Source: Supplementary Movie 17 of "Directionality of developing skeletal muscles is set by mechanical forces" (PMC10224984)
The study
The authors ask how muscle cells in the developing face acquire shape and direction next to forming cartilage, using live zebrafish embryos, mouse embryos and cultured myoblasts.

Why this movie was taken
It belongs to a test of the JNK signalling pathway. Living, anaesthetised zebrafish embryos were filmed by light-sheet microscopy, either untreated (control) or in the JNK inhibitor SP600125 (20 µM from 39 hpf in the related experiment), one fish per condition. Green: muscle-lineage cells marked through tbx1:CreERT2 (probably a DsRed reporter shown in green; only some cells are labelled). Magenta: fli:GFP, used here to follow cartilage-forming cells. The first frame is labelled control, 40-46 h (hours post-fertilisation). The last frame has no label; the clips probably run one after the other, so it may be the treated embryo. Frame interval not stated. Scale bar probably 20 µm, from the matching figure. No anatomical structure is labelled in the frames seen.

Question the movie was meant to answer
How do the shape, orientation and position of green cells relative to magenta cells behave over time, with and without the inhibitor?

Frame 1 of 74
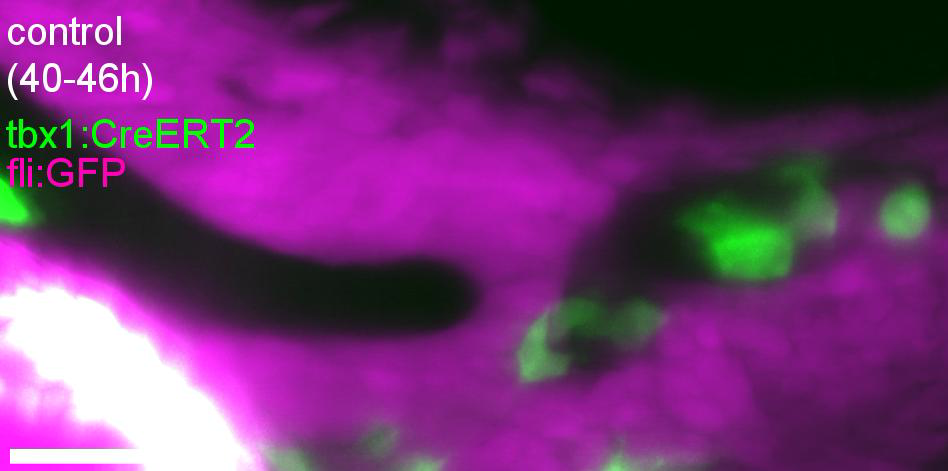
In the developing zebrafish face, cranial neural crest cells fill the pharyngeal arches and condense into cartilage, while mesoderm-derived myoblasts gather among them, elongate, align and fuse into muscles that will attach to that skeleton. In other work, crest-derived connective tissue guides muscle patterning. This experiment asks whether JNK, a kinase that can act downstream of planar polarity Wnt signals on the cytoskeleton, helps myoblasts gain shape and direction beside cartilage.

At the start of this control sequence, the muscle-lineage cells look early in morphogenesis. The tbx1-lineage cells form small groups of compact, rounded or polygonal cells, with one nearly round cell apart from the rest, and none is yet a long, spindle-shaped fibre. fli:GFP cells surround them as a continuous mesenchyme; cartilage elements are not distinct, and fli also marks endothelium, so not every positive cell need be a chondrocyte precursor.

One labelled group sits within a pocket lacking fli:GFP, which probably also holds unlabelled myoblasts, because recombination marks only some cells. The long, blunt-ended unlabelled band could be unmarked muscle, epithelium or a lumen. The saturated mass beside it overloads both channels, so its identity cannot be read. Movement and orientation changes cannot yet be judged.

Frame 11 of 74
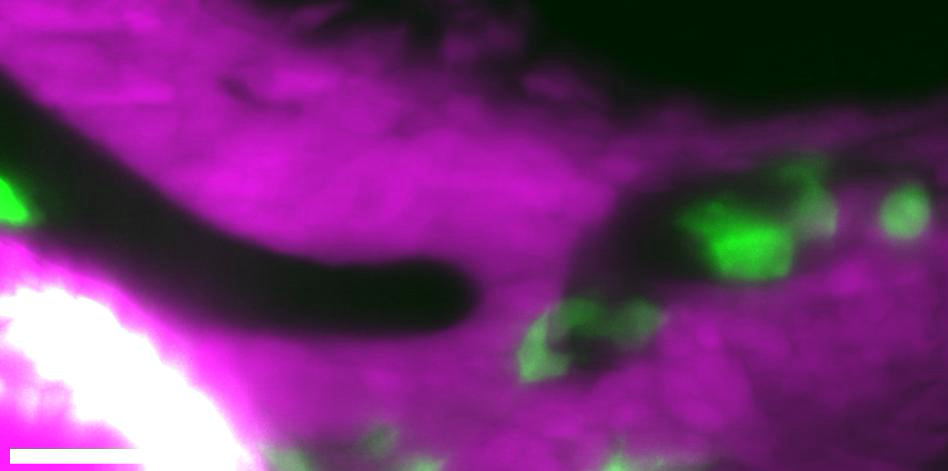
The control tissue shows no visible biological change here. Each tbx1-lineage cell keeps its outline, neighbours and brightness, including the compact group in the fli:GFP-negative pocket, the ring-like cluster beside it and the isolated round cell, and the fli:GFP mesenchyme keeps its texture. Living arch tissue would normally show at least slight shifts over time, so this is probably the opening image held while its labels were displayed. It should not be read as evidence that the myoblasts are static or slow to elongate.

With the labels gone, the unlabelled band can be followed without a break past the brightly labelled tbx1-lineage cell, which lies along its margin. That contact would fit a partly labelled muscle, but tbx1-lineage recombination could also mark pharyngeal epithelium, so the band's identity stays open. The starting state is therefore still compact, mostly unelongated cells surrounded by crest-derived mesenchyme.

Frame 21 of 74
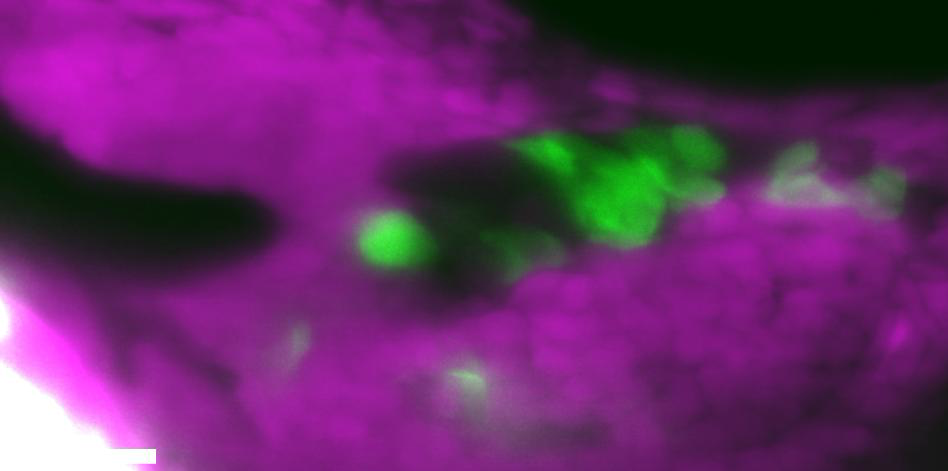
The control myoblasts are now actively changing shape and packing, but they have not yet become fibres. The whole arch drifts together by roughly 27 µm, through growth or slow movement of the embryo, so only changes between neighbours count. Against that drift, the bright tbx1-lineage group becomes a broader, contiguous cluster of several cells, with a tapered end reaching into the fli:GFP-negative pocket. This is probably early polarisation, though cells entering the imaged plane could also enlarge the group.

At the pocket's opposite end, a pale tbx1-lineage cell rounds into a sphere about 6.6 µm wide right after the held image; one frame later two smaller touching round bodies with about the same total signal take its place, then turn angular. This fits a division, so some muscle-lineage cells are probably still cycling, although without a nuclear marker two overlapping cells cannot be excluded. The brighter cell beside it goes from wedge-shaped to angular, then round by the end, with no daughters so far. The pale cells stay short and keep changing outline, so elongation is neither steady nor synchronous.

The fli:GFP cells below form a closely packed, cobblestone border, probably an early cartilage condensation; a related clip with a similar layout labels this flank as palatoquadrate. The bright cell beside the unlabelled band is carried out of the field, so its loss says nothing about what the band is.

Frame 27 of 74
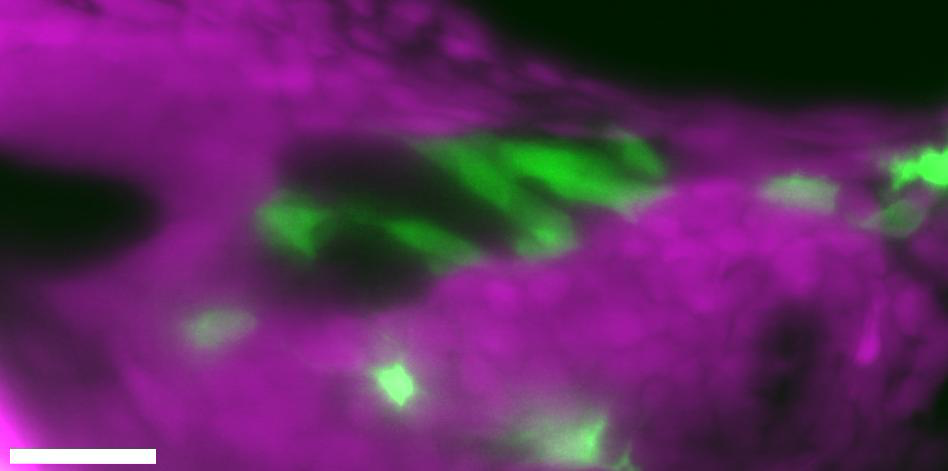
The control myoblasts are now polarising together, and the compact cluster resolves into several elongated tbx1-lineage cells lying nearly parallel. They slant across the fli:GFP-negative pocket, with some ends meeting the cobblestone fli:GFP border. The change is gradual: the cluster first splays into lobes, then separates into spindles. Actin and microtubules probably reorganise along a shared axis, perhaps guided by neighbours or adjacent crest cells, though a shifting focal plane could sharpen the effect.

Across the pocket, the paler cell extends forked, changing protrusions before settling into a spindle of similar slant. The round cell becomes angular and points into the pocket without producing visible daughters, so its rounding was probably temporary. A thin process briefly appears to join these two cells, then fades, which suggests exploratory contact or overlap rather than proven fusion.

Bright, angular labelled cells outside the pocket change shape without joining this alignment. Some appear abruptly, so they may be motile cells or cells entering the plane.

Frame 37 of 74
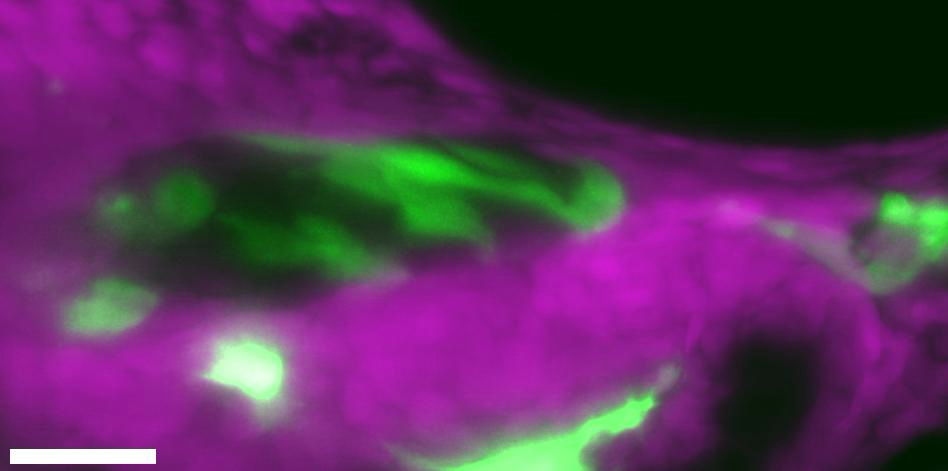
The control myoblasts are now lengthening into fibre-like cells, and their muscle mass stretches with them. Along the pocket's outer edge, a tbx1-lineage cell gradually extends a thin process toward the opposite end. The angle between the spindles and the pocket's long axis falls from about 40° to about 25°, largely because the pocket itself turns with the arch while the cells hold their common direction. The fli:GFP-negative pocket becomes about a sixth longer (roughly 61 to 71 µm) and more tapered without widening, so the whole group, including probable unlabelled myoblasts, is elongating. Stretching by the growing arch would fit, as would shared cytoskeletal polarity. In other work, the jaw-closing adductor mandibulae first makes sarcomeric myosin at about 53 h (PMC2270811), so shape probably precedes contractile function here.

Alignment is still uneven. The middle spindle broadens into overlapping lobes but keeps its tip against the fli:GFP border, perhaps as an early attachment. The far-end cell points along the pocket, then blurs and looks round; it may be retracting or tilting out of plane. No fusion is resolved.

Outside the pocket, very bright cells appear, stretch and vanish within a frame or two, and another spreads into a pointed shape. These are probably motile non-muscle cells, such as macrophages, though their identity is unmarked.

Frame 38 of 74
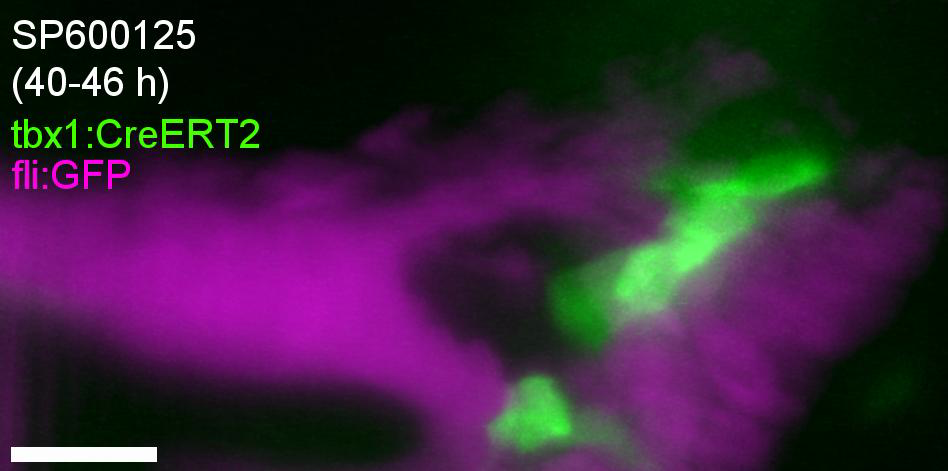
The system here is a different fish, with JNK signalling inhibited, so the abrupt change is not something the control myoblasts did. SP600125 competes with ATP in JNK's active site and would probably weaken signals to actin and microtubules, though it can hit other kinases. If treatment began at 39 hpf, as in the related experiment, this embryo has had only about an hour of exposure, so its appearance is mainly a starting point.

The tbx1-lineage cells already form an oblique chain, mostly short, blocky cells joined end to end, with a more stretched cell at the outer end. The chain runs between a fli:GFP-negative pocket, which may hold unlabelled myoblasts, and a dense flank of fli:GFP cells. A separate angular cell lies near the pocket's lower edge. The group is thus neither rounded nor disordered at the outset; the test is whether these cells lengthen and keep a shared axis as the control's did. Differences in anatomy or viewing angle limit direct comparison.

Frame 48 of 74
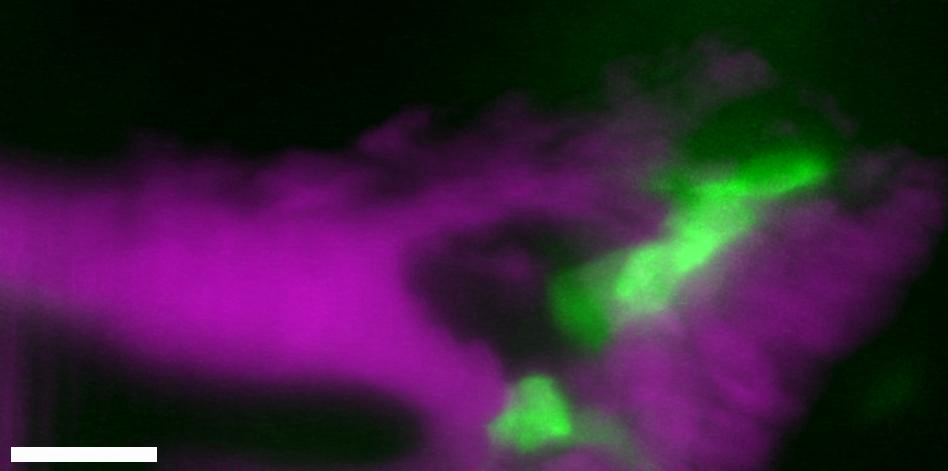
The inhibitor-treated tissue shows no visible biological change over this interval. Every tbx1-lineage cell in the oblique chain keeps its outline, contacts and brightness, as do the angular cell near the pocket and the fli:GFP mesenchyme. As in the control clip, this is probably the opening image held while its labels were displayed, so it is not evidence that JNK inhibition has frozen the myoblasts or blocked their elongation.

The starting state does hold one more useful detail. The angular cell has a fainter tbx1-lineage extension running from its side along the fli:GFP flank, which could be its own process or a second cell lying partly out of the plane. Some treated cells may therefore already be polarised at the start, probably from shape acquired before the drug took effect. The real test is whether they keep and lengthen these shapes once the sequence moves.

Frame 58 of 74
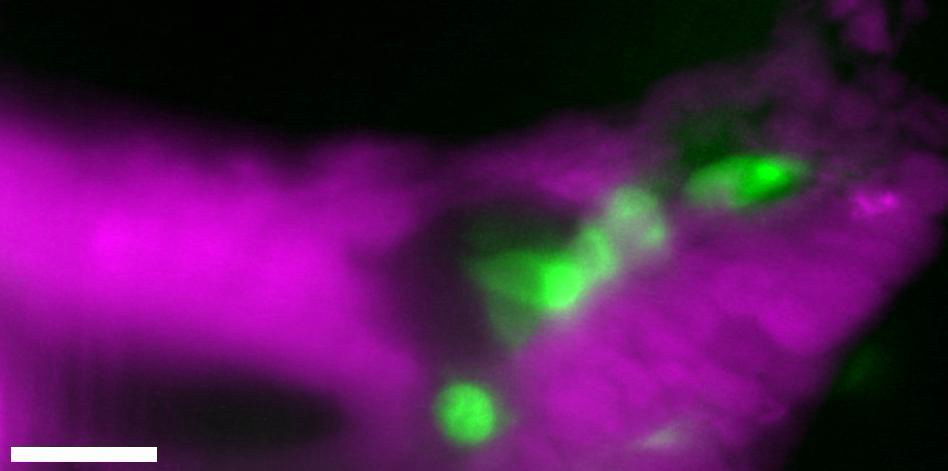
The inhibitor-treated myoblasts first hold their shared axis, then lose shape and contact instead of lengthening into fibres. Early on, the tbx1-lineage chain tightens into a smooth strand along the fli:GFP flank, as well aligned as the control spindles became, so these cells can still stretch and align. Later the outer cell separates, staying spindle-shaped but alone, while the strand's middle cells shorten into rounded, bead-like bodies, and alignment starts to fall. The paler wedge-shaped cells still spread into the pocket, so the rounding is not universal.

The angular cell beneath the pocket draws in its corners, shrinks in outline by about a third and becomes nearly spherical, staying so for the last few frames. Its faint extension contracts into a separate lobe and then fades, so it was more likely a second cell.

JNK inhibition may weaken the cytoskeletal polarity or adhesion that maintains elongation, but rounding for mitosis, drug toxicity or tilting out of plane remain possible; no daughters appear. SP600125 is also reported to arrest fish cells in prometaphase, at a higher dose (PMC7838586), so a round cell here need not reflect lost JNK signalling. The fli:GFP flank keeps its packing, yet its first bright specks appear at the outer margin, which could be early cell damage.

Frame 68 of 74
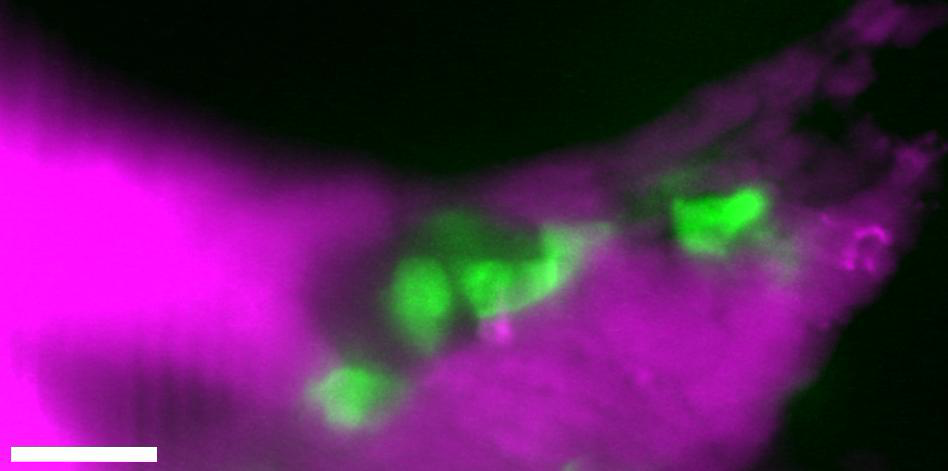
The inhibitor-treated myoblasts keep remodelling their shapes and contacts, but do not build a lasting parallel array; their shared alignment drops to less than half that of the earlier strand. Along the fli:GFP flank, the bead-like tbx1-lineage cells close up into a continuous strand that sends a thin process toward the outer cell, then the process fades or leaves the plane and the strand becomes lobed. The paler wedge-shaped cells swell into broad lobes; late and quickly, one becomes a discrete oval cell, with a gap opening between it and the strand while its tapered tip stays near the fli:GFP border. The outer cell loses its spindle shape, rounds, then turns angular.

The spherical cell beneath the pocket stays round until near the end, then spreads into an angular shape without visible daughters. At roughly a quarter of an hour per frame it has been round for about two and a half hours, against about half an hour for the control cell that rounded. Respreading argues against that cell dying; so long a rounding without division would fit a drug-stalled mitosis, though no nuclear marker shows it.

The fli:GFP-negative pocket changes from compact to longer and oblique, extending along the strand, so the muscle space can still elongate while the labelled cells stay short. Bright specks build up in the flank and reach the pocket's edge, so tissue stress may contribute. Protrusion and adhesion evidently continue, and JNK inhibition may instead impair how elongation is stabilised.

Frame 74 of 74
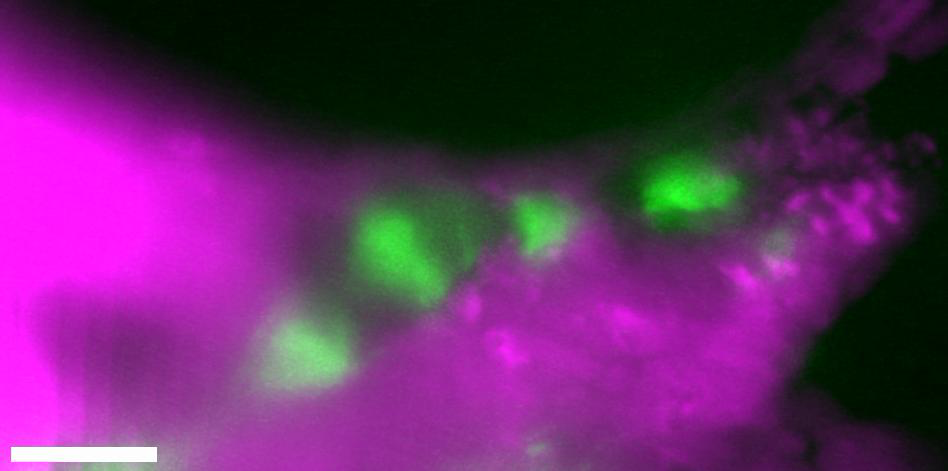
The inhibitor-treated myoblasts end as short, mostly separate cells, not as the lengthening array seen in the control. The oval tbx1-lineage cell first closes against the inner part of the strand, forming one broad lobe. This then resolves into a bright oblique cell beside a dimmer one, so contact or overlap is likelier than fusion. The strand's other end draws in and becomes a compact cell across a gap, while the outer cell shortens, then looks oval. The cell beneath the pocket broadens and dims but does not become a spindle. Almost no common direction is left among them, although the fli:GFP-negative pocket they occupy is still recognisable and about twice as long as it is wide. JNK inhibition may leave protrusion possible but elongation unstable, though one fish per condition cannot establish this.

The fli:GFP flank also changes: the bright specks seen earlier spread along it and beside the pocket, then abruptly become beaded clusters at its outer margin. These may be fragmenting or blebbing cells. The last jump could partly be a focal shift, but the build-up before it was gradual, and the control flank showed no such specks. Drug or light toxicity could therefore contribute to the myoblast shapes.

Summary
In the developing zebrafish face, mesoderm-derived myoblasts elongate among neural crest cells that are condensing into cartilage, and probably take direction from shared polarity and neighbouring tissue. A related clip with a similar layout labels the cartilage-forming flank as palatoquadrate, so this is probably a jaw muscle. Both clips are labelled 40-46 h and hold 27 distinct images each, so one frame is about a quarter of an hour.

The control tbx1-lineage cells begin compact (frames 1-11, a held image), and one probably divides at frames 12-13. They broaden and taper by frame 21, resolve into nearly parallel spindles by frame 27, and lengthen along the fli:GFP-negative pocket by frame 37 as the pocket itself stretches.

A second fish, treated with SP600125, starts at frame 38 with an oblique chain of cells already formed, again held until frame 48. Its cells tighten into a strand, then bead and separate by frame 58. They reconnect, lobe and round through frame 68, and end short and mostly separate at frame 74. Their protrusions and contacts persist, so JNK inhibition may destabilise elongation rather than stop movement, but toxicity could contribute.

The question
The movie answers partly. Control tbx1-lineage cells change from compact to elongated and take up a common slant with some ends against the fli:GFP border; their alignment more than doubles between frames 21 and 27 and lasts to frame 37, while their angle to the pocket's long axis narrows. Treated cells begin as well aligned as that, in a chain along the fli:GFP flank, and stay near it, but round, separate and lose most of their common direction (frames 57-74). This fits a role for JNK in sustaining elongation and shared orientation. It does not establish one: there is one fish per condition, starting anatomy differs, labelling is partial, focus shifts, and SP600125 can hit other kinases.

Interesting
First, rounding differs in length. A control cell is round for about half an hour (frames 20-22), a treated cell for about two and a half hours (55-66), and both then turn angular without visible daughters. SP600125 is reported to stall fish cells in prometaphase, at a higher dose (PMC7838586), so some rounding may be a blocked division and not lost polarity. I am moderately confident of the timing and not of the cause; nuclear and membrane reporters in three dimensions would decide.

Second, fli:GFP cells in the treated flank gain bright specks from about frame 55, which spread and form beaded clusters by frame 74; the control flank shows none. They may be dying, which could deprive myoblasts of cues. The change is clear, its cause uncertain; a live death reporter with vehicle and light-only controls would test it.

Third, the pocket elongates in both fish: in the control from about 52 µm (frame 14) to 71 µm (frame 37), and in the treated fish from about 26 µm and compact (48-58) to 36 µm and oblique (70-74). The muscle space may therefore lengthen with the arch even when labelled cells inside it do not, or the plane may shift. Confidence is low; labelling all myoblasts and measuring volume and tissue strain would distinguish these.

